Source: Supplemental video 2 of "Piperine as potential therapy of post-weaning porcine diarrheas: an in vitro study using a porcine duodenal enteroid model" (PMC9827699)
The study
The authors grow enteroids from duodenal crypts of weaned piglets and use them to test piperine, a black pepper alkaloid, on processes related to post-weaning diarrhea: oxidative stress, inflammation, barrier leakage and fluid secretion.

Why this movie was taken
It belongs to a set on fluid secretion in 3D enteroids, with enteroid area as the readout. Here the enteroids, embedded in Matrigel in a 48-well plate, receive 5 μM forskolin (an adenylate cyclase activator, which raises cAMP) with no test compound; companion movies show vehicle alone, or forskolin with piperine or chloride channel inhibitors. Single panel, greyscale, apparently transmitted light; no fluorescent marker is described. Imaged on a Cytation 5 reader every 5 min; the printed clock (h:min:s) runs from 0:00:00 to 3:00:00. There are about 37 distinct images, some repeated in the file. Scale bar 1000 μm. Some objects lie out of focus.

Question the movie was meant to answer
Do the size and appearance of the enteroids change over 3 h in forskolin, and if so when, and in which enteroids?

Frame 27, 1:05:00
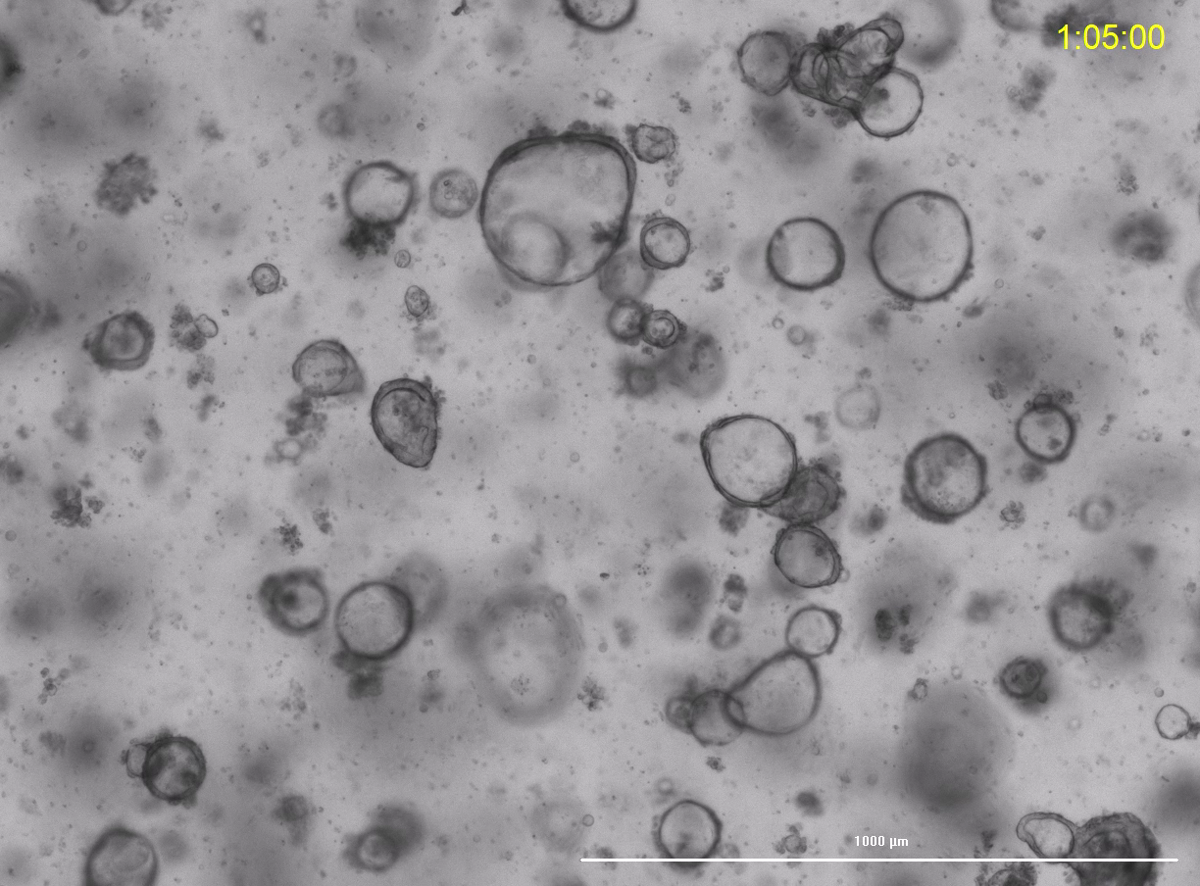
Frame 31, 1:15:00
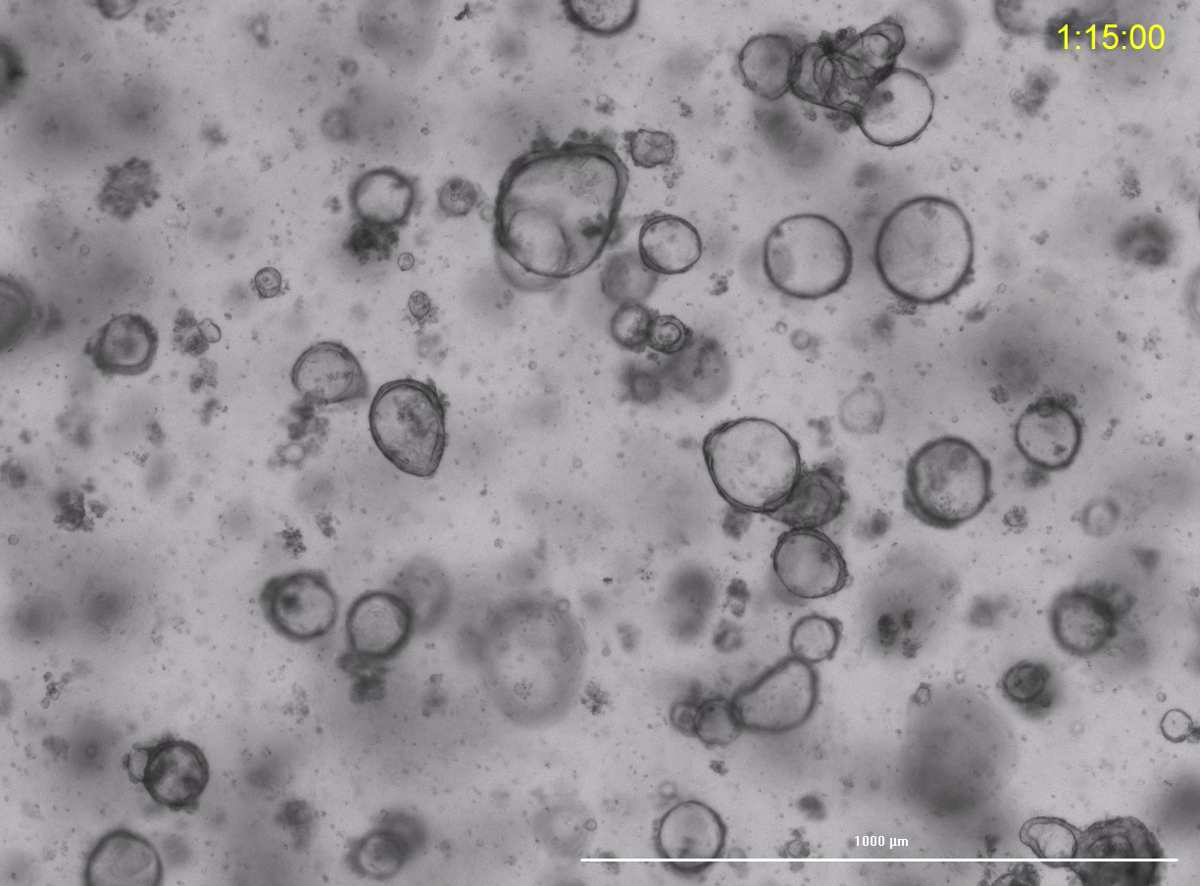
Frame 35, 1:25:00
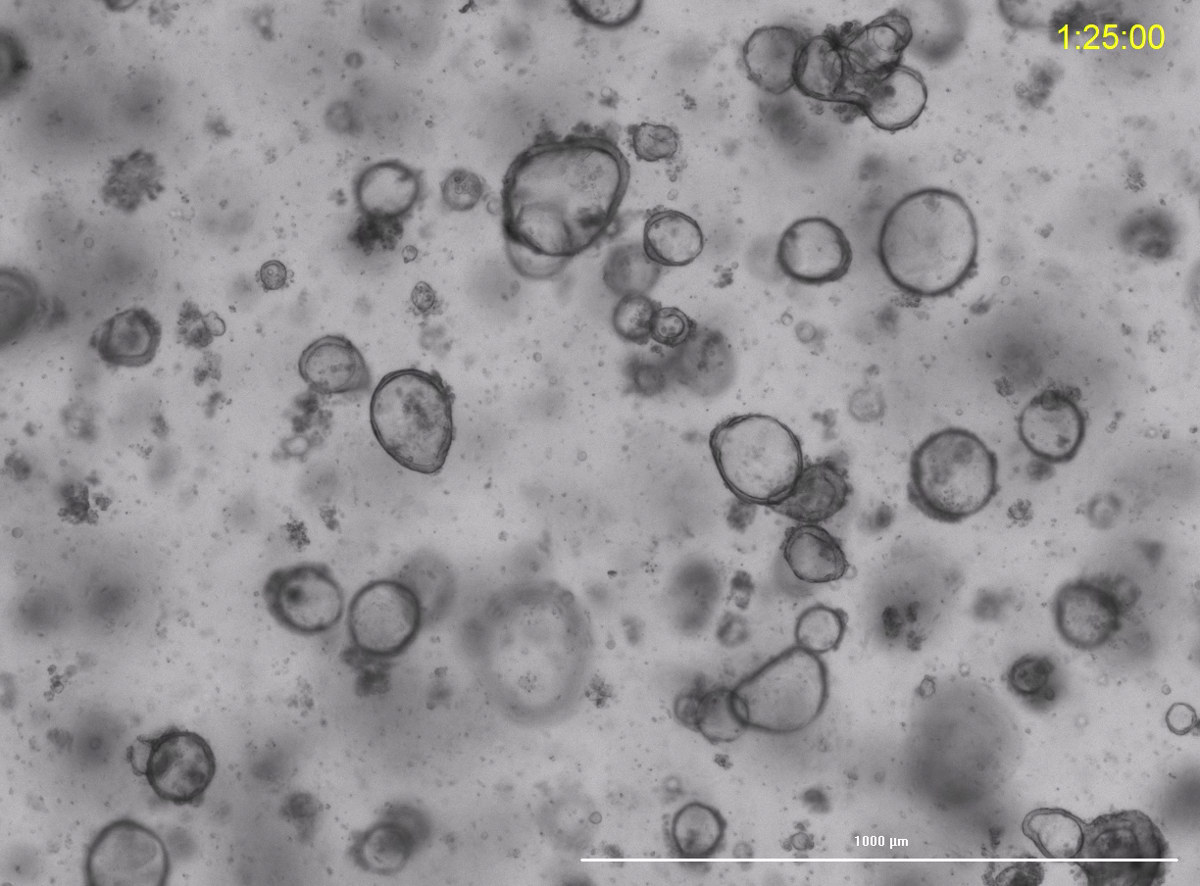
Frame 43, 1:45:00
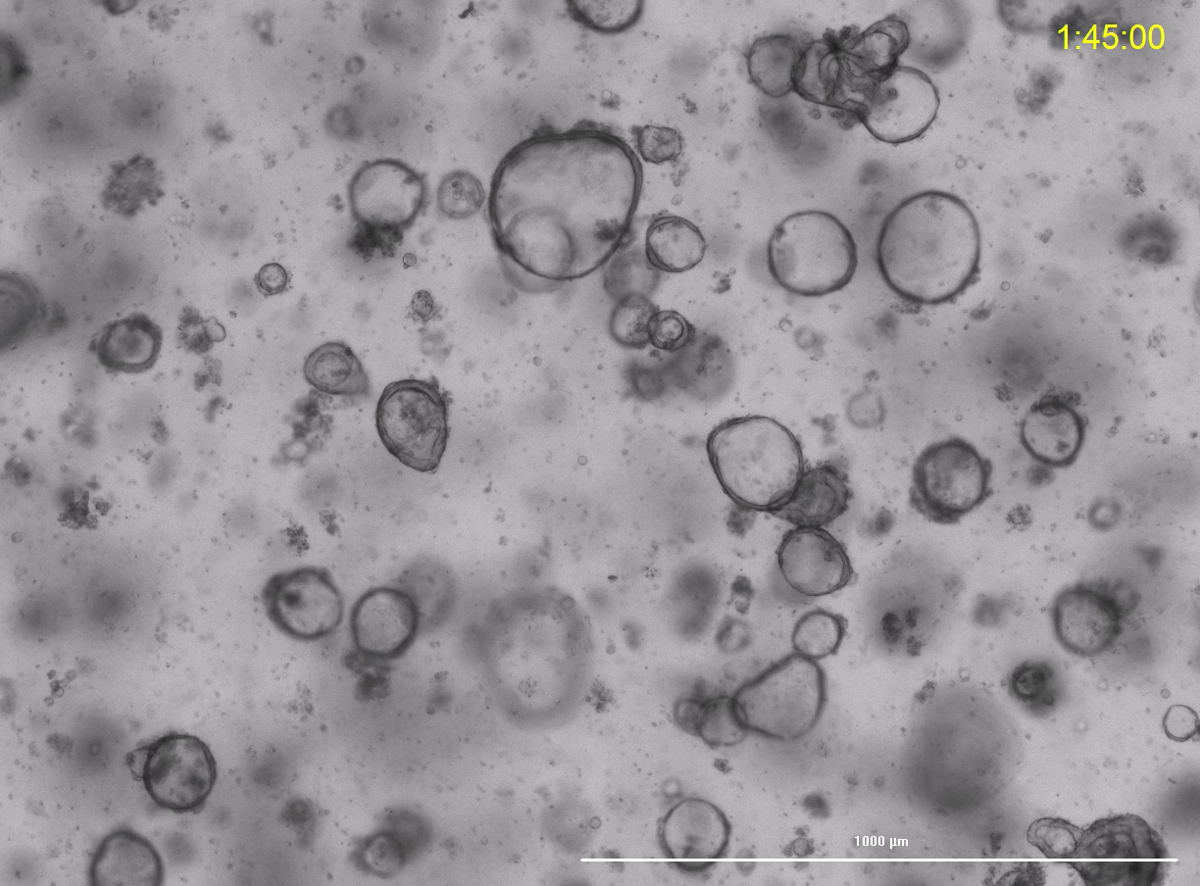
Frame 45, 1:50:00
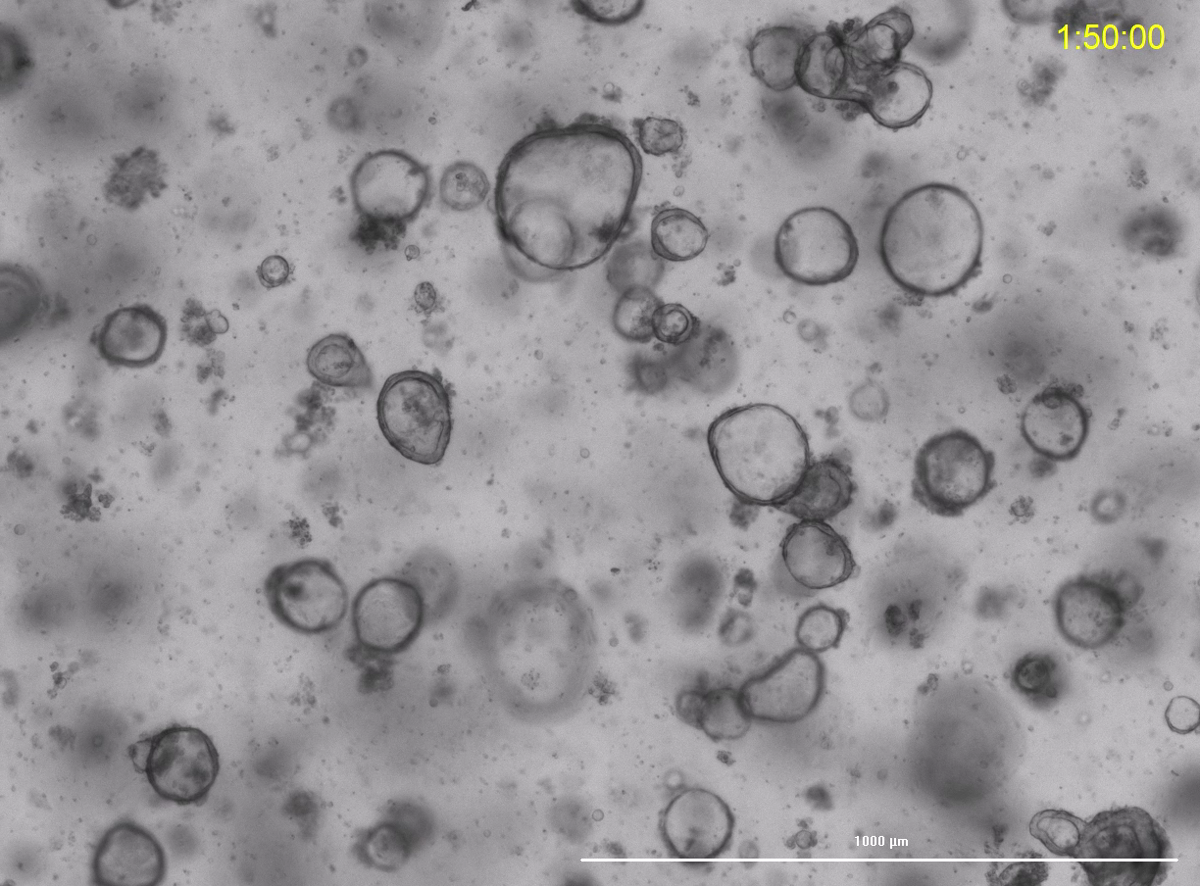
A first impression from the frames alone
The size at which venting stops is as reproducible as the size at which it starts, and partial emptying is the rule. Frames: the pear-shaped enteroid empties from about 145 x 180 um three times and comes to rest at about 115 x 150, 118 x 155 and 127 x 155 um; after the earlier fourth release from a smaller size it rests near 123 x 155 um. The long axis at rest barely changes and an open lumen remains. Inference: this looks like a hysteretic valve, opening at high wall tension and closing at a lower one, rather than a tear that drains until healed. The notes discuss the opening size but not this closing set point.

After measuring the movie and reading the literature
Leaking gut mini-organs empty only partway
When fluid-swollen pig gut mini-organs suddenly leak they almost always stay larger than they began, but their stopping size is only loosely repeatable and the images cannot show whether a valve closes.

What cannot be tested comes first: these movies hold no readout of tension, junctions or myosin, and one image every 5 min does not resolve the moment a leak closes. The test of a strict closing size that could be run came out against it.

Forskolin makes these pig enteroids fill with fluid, and many then lose part of it abruptly. The first reader proposed that emptying stops at a size as reproducible as the one at which it starts, and inferred a valve.

For the pear-shaped enteroid the observation holds. After drift correction and outlining of all 37 distinct images, it released fluid four times from 22,700, 21,300, 20,730 and 19,210 um2 and stopped at 13,550, 15,210, 15,270 and 15,430 um2. Trough scatter is 5.9%, peak scatter 6.9%. It never returned to its starting 11,230 um2; the lumen stayed open inside a thickened wall. After release four it barely refilled, unlike the earlier cycles.

Partial emptying is the firmest result. Among 24 hand-picked enteroids in the forskolin, GlyH-101 and CFTRinh-172 movies, about 74 of 77 troughs stayed more than 10% above starting area, with median volume loss 38%. None of 11 enteroids in vehicle, STa and piperine movies released, but they swelled too little to test the closing size.

The repeatable stopping size is weaker. Only 14 enteroids had three or more releases; troughs were no more scattered than peaks in 8, and scattered by over 10% in 6. Shuffling each enteroid's drained fractions predicts scatter of 0.131 against 0.081 observed, lower in 12 of 14, but this fades for the other movies alone (p=0.073) and for drops above 25%. In a simulation sampled every 5 min, a strict set point gives scatter near 0.03 and slope near 0.09; the pooled data show 0.081-0.098 and 0.36-0.43. Draining an independent fraction gives 0.082-0.127 and 0.19-0.63, close to the data, and shows that the shuffle test leans towards a set point. So a soft preferred size remains possible, not demonstrated.

Elastic recoil after a pressure-driven leak explains this most simply; that cause is inferred.

The source paper's Figs. 6 and 7 show only 3-hour endpoints, and its passages searched do not mention emptying. Reversible bursting of porcine enteroids is published. The nearest opened paper, Hof 2021, already assumes separate opening and closing thresholds. What is left as new is a modest measurement of how far porcine enteroids empty. A relevant inflation-collapse paper could not be read.

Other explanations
1. Fractional or timed draining until healed (about 20%). For: pooled slope 0.36-0.43 and trough CV 0.081-0.098 lie in or at the edge of the simulated range (0.19-0.63 and 0.082-0.127); r>0.5 in 7 of 14; the pear stays down after release 4. Against: slope 0.16 in the main movie, pear r=-0.85, and shuffle test.

2. Active hysteretic valve with a set closing tension (about 10%). For: the pear's last three troughs lie within 1.5%. Against: a strict set point predicts CV 0.03 and slope about 0.09, neither seen when pooled; s1 and other6:l scatter by 23-24%; no tension, myosin or junction readout. A set tension in a wall that changes over time is not excluded.

3. Sampling dominates the trough pattern (about 10%). Refill is 6-12% of area per 5 min and 22 of 77 releases fall within one interval. In the simulation sampling alone gives a strict set point only 3% scatter, so it cannot explain the observed scatter, but it hides true minima and closing times.

4. Focus, drift or outline artefact: rejected as the cause of the releases. The outline follows the wall, debris stays still, and the same outliner gives smooth control traces.

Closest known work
NEAREST OPENED: PMC7903752 (Hof 2021). Pancreas and cholangiocarcinoma organoids inflate, collapse and re-expand; the 3D model has separate thresholds for rupture and for closing ('the shell closes and the liquid stops to be released'). Same: cycles and a hysteretic closing rule. Differs: closing is a model assumption, collapse described as to about initial size, 30 min sampling. What is left as new: within-enteroid peak and trough measurements in porcine enteroids, showing partial emptying and only a loose stopping size.

PMC8235647 (opened). Porcine enteroids burst in swelling assays and swell again. Differs: passages read do not measure how far they empty.

PMC8664257 (opened). Hydra spheroids: osmotic inflation, rupture at critical stretch, deflation cycles. Differs: animal tissue; opening emphasised.

PMC10997591 (opened). Over-pressurised MDCK cysts burst and can repair, but most cease inflating. Differs: electrical inflation.

PMC11999871 (opened). Intestinal organoid lumen volume and crypt shape bistability. Differs: no closing size in passages read.

NOT OPENED: PMC8419000 (Tallapragada 2021, intestinal inflation-collapse) is outside the open collection; Ruiz-Herrero's gated oscillation model is known only from Hof's citation. Either may contain the result.

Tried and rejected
- First control outlines were misplaced (seen); discarded and replaced by a check.
- Merging, overlapping or scale-bar-crossed enteroids (mid, big, bot, L0, LR, bl in main; c, d, h, j, k, m in GlyH-101; c, e, h in CFTRinh-172) were left out. Selection was by eye and not blind.
- A strict set point was simulated and rejected for the pooled data; fixed-fraction draining, which I first took as disfavoured from the shuffle, is not excluded once the shuffle's bias is simulated. The simulation has chosen parameters and essentially no outline noise.
- Shuffle test not significant for drops above 25% or for the other movies alone (p=0.073).
- The first statistics script failed. A last literature search was refused, no searches left.
- Lumen volume was not measured; area^1.5 of the outer outline understates lumen loss.

